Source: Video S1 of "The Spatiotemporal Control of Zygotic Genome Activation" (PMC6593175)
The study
The authors profile RNA polymerase II on chromatin, and RNA levels, in early Xenopus tropicalis (frog) embryos to learn when and where zygotic genes are switched on. They also block signalling pathways (Wnt, Nodal, BMP) or remove transcription factors and examine gene expression and embryo shape.

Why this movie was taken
It belongs to the loss-of-function experiments. Four zygotic T-box transcription factors (zygotic VegT, Eomes, Tbxt and Tbxt.2) were knocked down together; the text supplied does not state the knockdown method for this set. Whole embryos were filmed simultaneously, in greyscale, with no fluorescent marker mentioned. Left column: knockdown ("T-box KD"). Right column: control. Top row: embryos filmed from the vegetal side; bottom row: from the animal side. Filming runs from early gastrula to mid-tail bud stage. The printed clock runs from 00:00 to 12:50, read here as hours:minutes, which gives about 5 min per frame over 155 frames. No scale bar is shown in the supplied frames.

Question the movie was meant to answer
How do the tissue movements and overall shape of embryos without these four factors compare with those of control embryos over this period?

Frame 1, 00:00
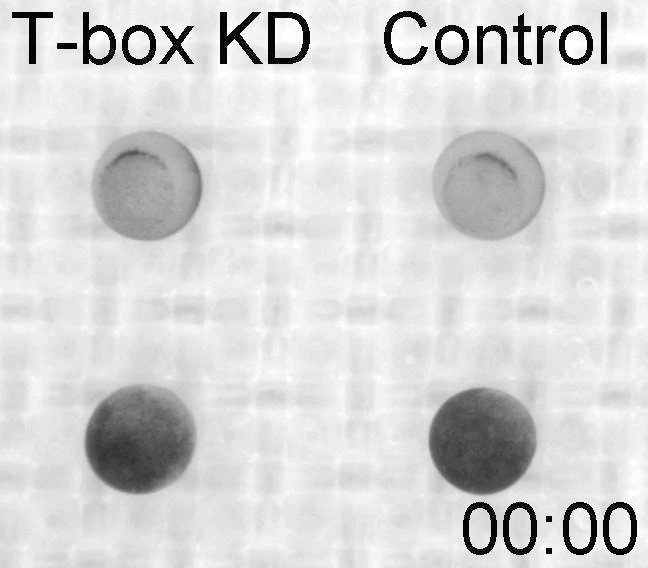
Each sphere is a whole frog embryo at the start of gastrulation, when a ball of cells rearranges into three germ layers. Pigmented animal cells will form skin and nervous system, pale yolky vegetal cells will form gut, and the marginal belt between them is mostly future mesoderm. Normally, this belt rolls inward around the blastopore while animal ectoderm spreads over the yolk (epiboly). Dorsal mesoderm and neural tissue then narrow and lengthen by convergent extension, building the head-to-tail axis. In other work, T-box factors switch on mesodermal genes and genes needed for these movements, so the knockdown tests which movements depend on them.

Both vegetally viewed embryos have already begun: a dark arc at the yolk edge marks the early dorsal lip, where bottle cells constrict their outer faces and concentrate pigment. The arc is similar in knockdown and control, so dorsal patterning and this first constriction do not visibly require the four zygotic factors. Maternal products, including maternal VegT and β-catenin, probably suffice, although incomplete knockdown could also explain it. The animally viewed embryos are round and covered by pigmented ectoderm, with no axis yet; their uneven shading probably reflects tilt or natural pigment variation.

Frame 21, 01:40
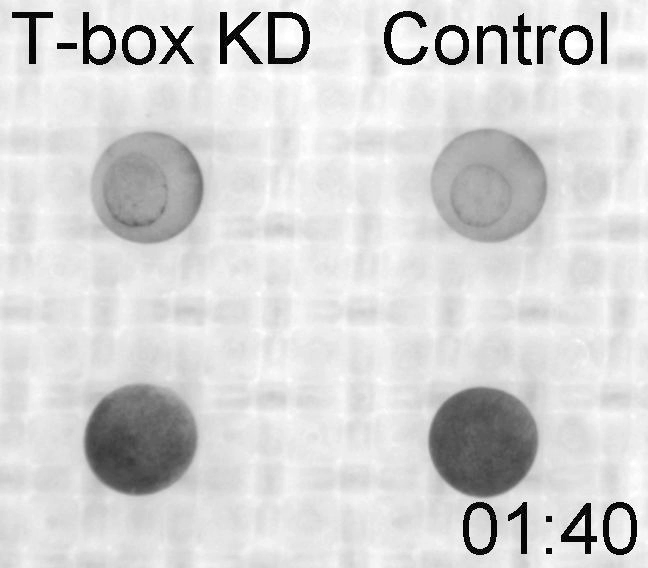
The marginal belt is now closing over the yolk in both embryos, but the knockdown is beginning to lag. Bottle-cell constriction spread from the dorsal lip around the sides to the ventral edge, completing a ring around the exposed yolk plug by about 00:50 in both, so lateral and ventral blastopore initiation also proceeds despite the knockdown.

After that, the control lip kept advancing, especially dorsally, leaving a smaller, round plug with a thin rim. The knockdown's dorsal lip barely advanced, so its plug remains larger and oval, and its ventral bottle cells stay conspicuously pigmented at the surface. Probably its mesoderm is involuting and converging less forcefully, pulling the lip and bottle cells inward more slowly. Tilt could exaggerate the oval shape, and a single embryo cannot exclude a simple delay.

From the animal side, both ectoderms have lightened slightly and by about the same amount, consistent with epiboly stretching the cells and diluting their pigment. The control's pigment also becomes more even, though a slight rotation could contribute. Neither shows an axis.

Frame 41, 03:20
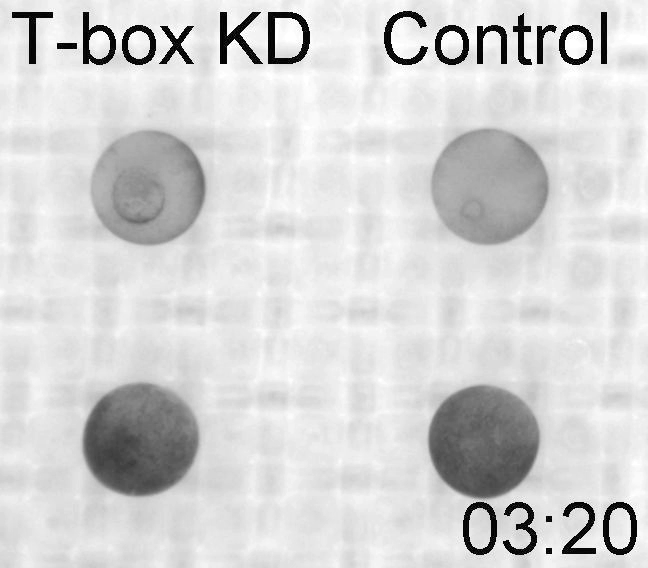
The control's blastopore is almost closed, while the knockdown's has only recently begun to narrow. The control's marginal tissue has drawn in around the yolk plug to about a third of its former diameter. The dorsal lip has travelled much further than the ventral, so closure is off-centre, as expected when dorsal mesoderm involutes and converges more vigorously.

The knockdown plug hardly changed until about 02:10, then shrank by about a quarter and became rounder, with pigmented bottle cells still at its rim. Much of the gap is therefore a start delayed by more than an hour. The control's ring also began slowly and then accelerated, so a widening gap does not by itself show a lower rate, and at the same plug size the knockdown's rim has so far moved only slightly more slowly. The remaining closure may come from epiboly and from convergent thickening, which draws in the marginal zone before it involutes and can close the blastopore of ventralized *Xenopus laevis* embryos that lack notochord and somites (PMC9064293). Incomplete knockdown or generally slowed development could also contribute.

From the animal side, the control ectoderm becomes paler in patches, consistent with continued spreading, while the knockdown lightens about half as much. Neither shows an axis yet.

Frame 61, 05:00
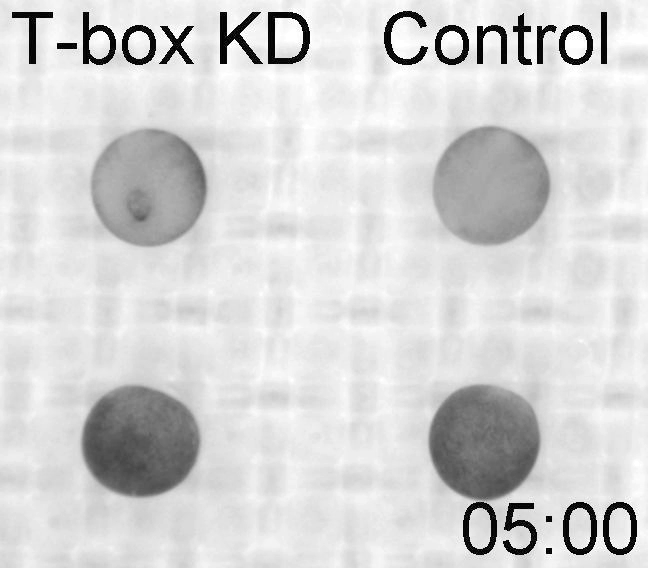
The control finishes closing its blastopore and moves on, while the knockdown closes much of its own, late. By about 03:55 the control lips had met over the yolk, leaving a small dark spot that drifted toward the embryo's margin and was all but lost from view by 05:00. This drift suggests that dorsal tissue is still extending behind the blastopore, though rotation of the whole embryo could also carry it.

The knockdown plug shrank to roughly half its width and became a narrow oval. The side with the most pigmented bottle cells, probably ventral, hardly moved, while the opposite lip advanced and the flanks drew together. Closure sped up, as the control's did when its ring was small, but it covered the same range of plug sizes in about 75 minutes where the control took about 50. A late start and a moderately weaker pull therefore both contribute.

From the animal side, the knockdown had been swelling slowly, like the other embryos, until it abruptly flattened at about 04:55, losing about 3% of its outline area within five minutes. Probably fluid has begun to escape from an internal cavity, though tilting could contribute. The control flattens along one edge and pales there without shrinking, perhaps early neurula reshaping; neither embryo shows clear neural folds.

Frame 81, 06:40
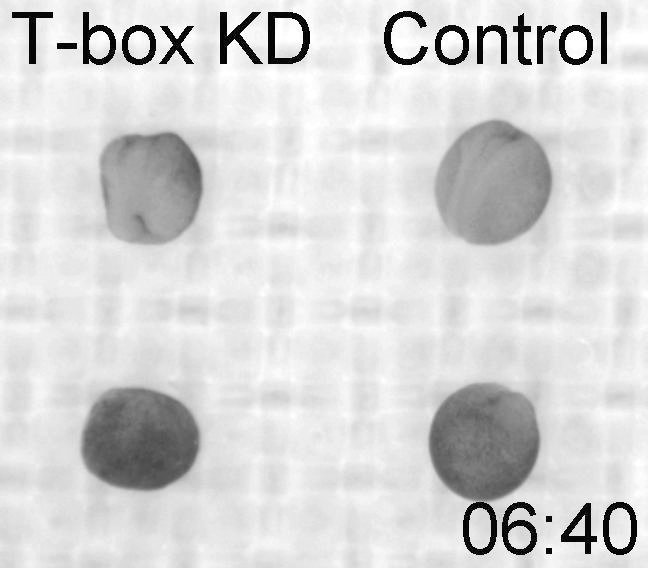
The control embryo is now neurulating: its dorsal ectoderm is probably folding into a neural tube. Seen from the vegetal side, long parallel ridges emerge and sharpen along the surface, and the body lengthens slightly along one axis, as expected if neural folds are rising over extending dorsal tissue. From the animal side, an edge indents from about 05:35, deepens into a cleft by 06:25, then smooths as its sides approach, probably the anterior folds meeting. Because this cleft forms at the previously flattened, pale edge, early neural reshaping now explains that flattening better than tilt.

The knockdowns instead partly collapse. The vegetally viewed one stops swelling at about 05:15 and loses about a tenth of its outline area by 06:40, becoming narrower and angular with a notch opposite the blastopore; the other, which started at 04:55, loses about 8% by 05:55. Controls keep enlarging throughout. The vegetally viewed knockdown's blastopore is still open when this begins and only then narrows to a slit, so fluid may be leaking out through it, although buckling of ectoderm over poorly extended mesoderm could also contribute. No comparable long ridges appear yet. This collapse is a different process from the control's folding, so its similar timing says nothing about delay.

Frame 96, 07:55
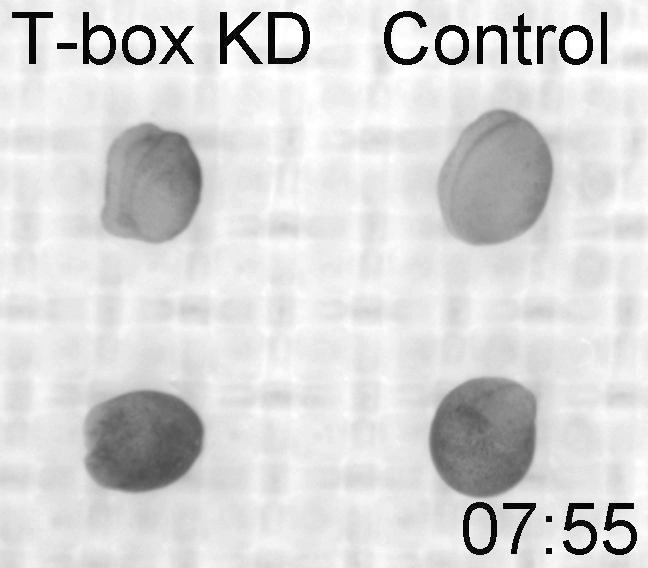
The knockdown embryos now fold their dorsal ectoderm, later than the controls. In the vegetally viewed knockdown, long folds emerge from about 07:05 and deepen, running from the notched end toward the blastopore, whose slit blurs into a faint, shallow dent between them. The animally viewed knockdown pales and indents at one edge, forming two lobes by 07:55, much like the control's earlier cleft. These are probably neural folds, so neural induction and folding seem to need little input from the four factors. My earlier contrast of ridges against none was therefore partly a matter of timing, and delay contributes. The body lengthens only slightly, however, as expected if weak mesodermal extension persists.

The vegetally viewed control becomes egg-shaped as its axis extends, and its ridges draw together beside a narrow groove, consistent with neural tube closure. In the other control, a pale bulge, probably the head, becomes better defined. A pigmented patch darkens at its border, possibly the cement gland, a mucus-secreting organ; no clear counterpart appears in the knockdown.

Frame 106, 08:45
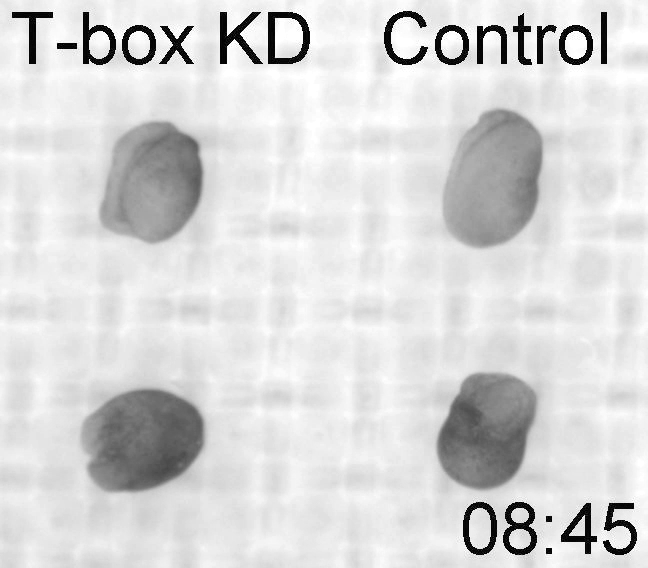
The control embryos abruptly lose their rounded neurula shape and begin to look like early tail buds. From the animal side, the probable head is set off from the trunk by a waist that appears between about 08:20 and 08:30 and then deepens. The pigmented patch beneath it becomes darker and more compact, strengthening the cement gland interpretation.

The other control narrows at nearly the same time, and its flank, probably ventral, buckles inward. Both had been swelling, then lose about 14–16% of their outline area within some 20 minutes without lengthening, so convergent extension explains this poorly. Fluid leaving the gut cavity (archenteron) fits best: in *Xenopus laevis*, the late neurula's blastopore opens and lets this fluid out, collapsing the cavity (PMC10182286). The fluid itself is not visible here, and the body could partly be deepening out of view.

The knockdowns show no such collapse now, having already lost outline area between about 04:55 and 06:40, perhaps because an unsealed blastopore could not hold fluid. The vegetally viewed one's long folds draw together toward a single groove, much as the control's had by 07:55, while the animally viewed embryo's notch deepens between two lobes. Neural folding thus continues late, but head and trunk remain undivided, and the body barely lengthens.

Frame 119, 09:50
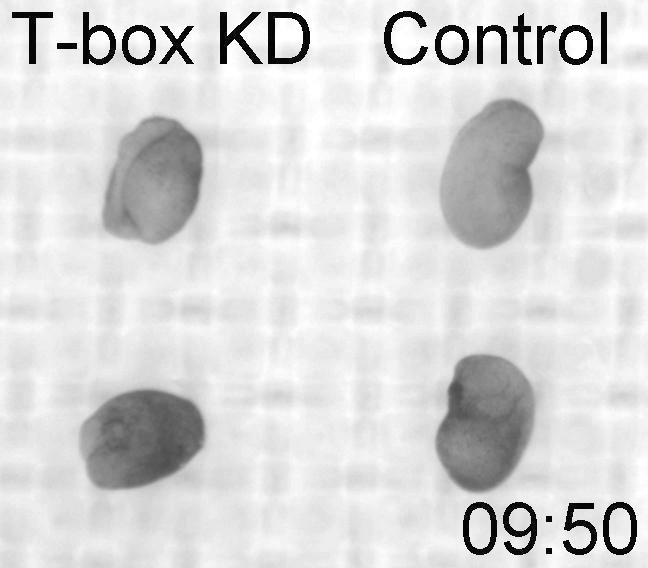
The control embryos now take on a tail-bud profile, with a convex back and a concave belly behind the head. Both also appear to roll about their long axis. The animally viewed control turns gradually between about 08:50 and 09:30, bringing its probable cement gland to the ventral edge, while the other's dorsal groove disappears from view. Epidermal cilia or a shifting centre of mass could drive this. The animally viewed body lengthens by about a seventh and the other by about a tenth, consistent with continued axial extension, though rolling exaggerates both. With the animally viewed embryo now on its side, its back is smooth and the "waist" is a concavity of the belly, the part expected to slacken if the gut cavity has emptied. The abrupt narrowing came before most of this roll, so viewing angle does not account for it.

The knockdown keeps closing its neural folds: the notch between the two lobes largely seals by about 09:20, and the other embryo's groove tightens. Both remain short and without a distinct head, so neural closure proceeds despite poor axial extension, making simple delay a less complete explanation.

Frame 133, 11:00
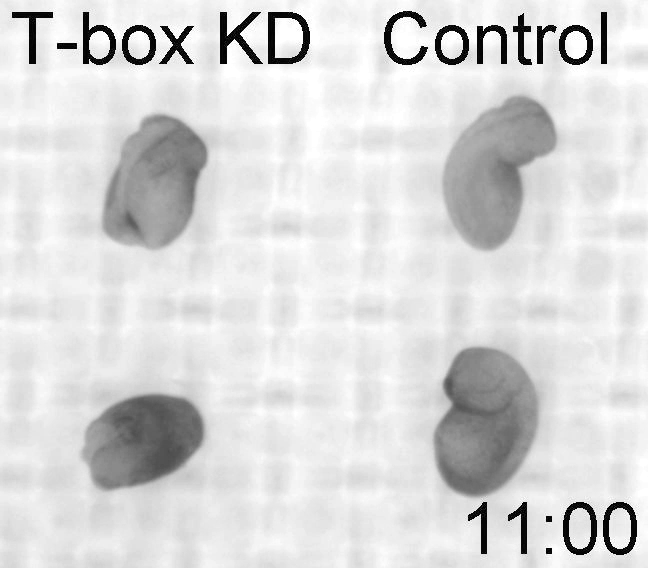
The control embryos are now shaping heads and drawing their trunks out into tail-bud form. In the animally viewed control, the furrow behind the head deepens and curved creases outline swellings within it, probably the eye and gill-arch primordia. The cement gland stands out at the ventral edge, and the body lengthens by nearly a tenth. The other control's trunk slims as its head bends ventrally, mostly after 10:25. Axial mesoderm and neural tissue probably keep extending while the belly stays short, which would curve the body, although a slight roll also exposes dorsal lines.

The vegetally viewed knockdown lengthens modestly, and a blunt bulge overhangs a new flank hollow. This may be a rudimentary head, so my earlier "without a distinct head" needs softening. At the other end a dark cleft deepens where the blastopore slit was last seen, so closure there looks incomplete, of the blastopore, the posterior neural folds or both. The animally viewed knockdown narrows by nearly a tenth without lengthening, and a broken ring of pigment beside its pale lobes gathers into a patch, possibly a late cement gland. Anterior shaping thus proceeds partly, while trunk formation remains poor, fitting a mainly mesodermal defect.

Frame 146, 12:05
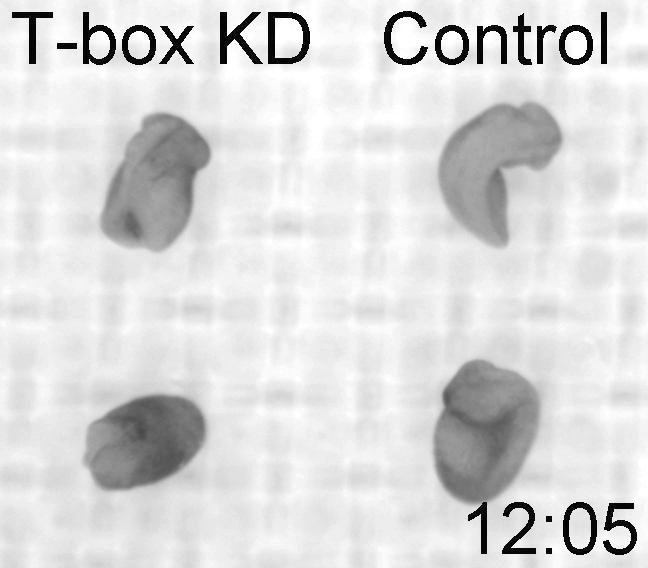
The control embryos are separating an axial trunk from the yolky belly and beginning to shape a tail. In the vegetally viewed control, the rear tapers from blunt to pointed, mostly between 11:10 and 11:45, while the body curls into a crescent. This fits early tail-bud formation, but the belly also rolls out of view, so the trunk slimming I described earlier is probably partly a viewing effect. In the other control, a pale band stands out along the back, probably neural tube and somites, bounded from the belly by a deepening groove. A dip forms behind a bump on its head from about 11:30, possibly a brain bend exposed by rolling; its outline does not lengthen.

The knockdown embryos change little. One's blunt anterior bulge overhangs its flank slightly more, while the cleft at its rear widens into a dark pit, either unclosed neural groove or, given its position, a reopening blastopore; neither embryo forms a tail. This widening posterior difference fits other work, in which *Xenopus tropicalis* embryos lacking these T-box factors gastrulated poorly and formed no muscle or other mesodermal derivatives, while making an oversized neural tube in the tail bud (PMC3791401).

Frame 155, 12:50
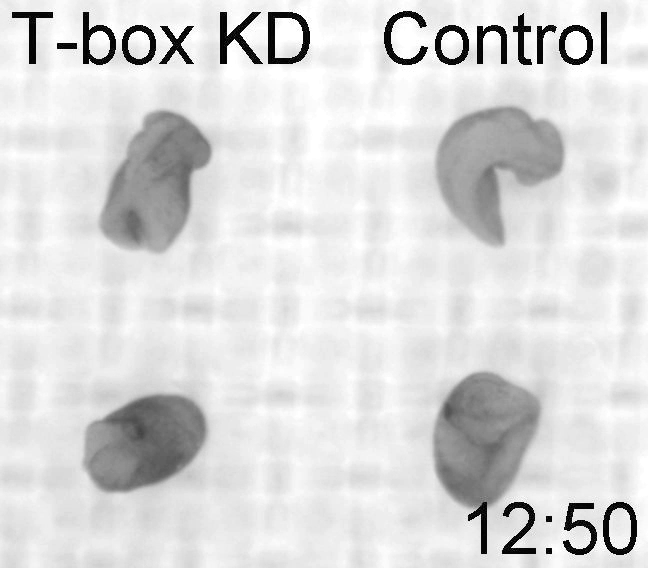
The control embryos keep curving their heads ventrally, as continued growth of the back relative to the yolky belly would produce. The vegetally viewed control's head swings down and its back arches further, while its tapered rear scarcely changes, so trunk bending outpaces tail growth here. The animally viewed control's outline shortens slightly, its cement gland moves inward from the edge and its head profile smooths. This embryo is probably bending or rolling toward the camera, so the head dip I tentatively called a brain bend was largely a matter of viewing angle.

The knockdowns change only subtly: one flank hollows slightly and the rear pit remains open between two lobes, while the other embryo stays a short ovoid with pale lobes. By the end, they have gastrulated late and folded ectoderm, but lack a clear trunk or tail. This lasting difference in form favours impaired mesoderm formation and axial extension over delay alone, although one embryo per view cannot show how consistent it is.

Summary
Frog gastrulation internalises mesoderm and endoderm as ectoderm spreads over the yolk; extending dorsal tissues then build the body axis. At 00:00 both vegetally viewed embryos had a similar dorsal lip, and by about 00:50 bottle cells ringed the yolk in both. The control's blastopore closed by about 03:55. The knockdown's hardly moved until about 02:10, still held an oval plug at 05:00, and narrowed to a slit by 06:40. All embryos swelled slowly at first; both knockdowns then lost about a tenth of their outline area between 04:55 and 06:40, and both controls about 15% at 08:20–08:45.

Control ectoderm showed probable neural folds from about 05:35 to 06:40; comparable knockdown folds appeared from about 07:05 and drew together by 08:45–09:20. Controls then set off a head, developed a probable cement gland and curved their trunks, and one rear tapered by 11:45. The vegetally viewed knockdown lengthened modestly, with a blunt, possibly anterior, bulge and an open rear pit; the other stayed short. Probably, weak mesodermal involution and convergent extension delayed closure and limited the axis, while ectodermal folding continued. The movie does not show mesoderm directly, but in other work *Xenopus tropicalis* embryos lacking these T-box factors gastrulated poorly and formed no mesoderm (PMC3791401).

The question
The movie partly answers the question. Overall shape differs clearly: at 11:00 and 12:50 controls have distinct heads, and the vegetally viewed one has a curved, tapered trunk, whereas the knockdowns are short, without a clear trunk or tail. Blastopore initiation looks similar (00:00), but closure starts over an hour late and then runs moderately more slowly (05:00), and neural folding is late (07:55). The knockdowns thus start gastrulation and fold ectoderm but extend poorly. Delay contributes, yet the early collapse, open rear pit and different form make delay alone unlikely. Internal movements cannot be seen, rolling distorts lengths, and one embryo per view leaves consistency, knockdown efficiency and off-target effects unresolved.

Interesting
1. Knockdown blastopore closure stalls, then proceeds at roughly 70% of the control's pace at matched plug sizes. Convergent thickening, which can close the blastopore without convergent extension (PMC9064293), and epiboly are candidates. The timing is clear in this embryo; the cause is uncertain. Tracking labelled ectoderm and marginal zone, and comparing explants of each, would separate them.

2. The animally viewed knockdown has a broken ring of pigment beside its pale lobes by about 09:30–09:50, which becomes a compact dark patch by 11:00 and darker by 12:50. It may be a late cement gland, which would suggest that anterior ectoderm is still patterned. Confidence is low, because a shadowed fold could look similar. In situ hybridisation for *ag1* (cement gland) and *otx2* (anterior) would test this.

3. Both controls collapsed within minutes of each other at 08:20–08:45, as expected when archenteron fluid leaves through the late neurula blastopore (PMC10182286). Both knockdowns shrank some three hours earlier, and in the one whose blastopore is visible it was still open. Perhaps T-box-dependent tissue around the blastopore normally seals the fluid in. The shrinkage is clear; the leak is a guess, and which cavity would empty is unknown. Dye injected into the archenteron or blastocoel, with rescue by knockdown-resistant T-box mRNAs, would test it.

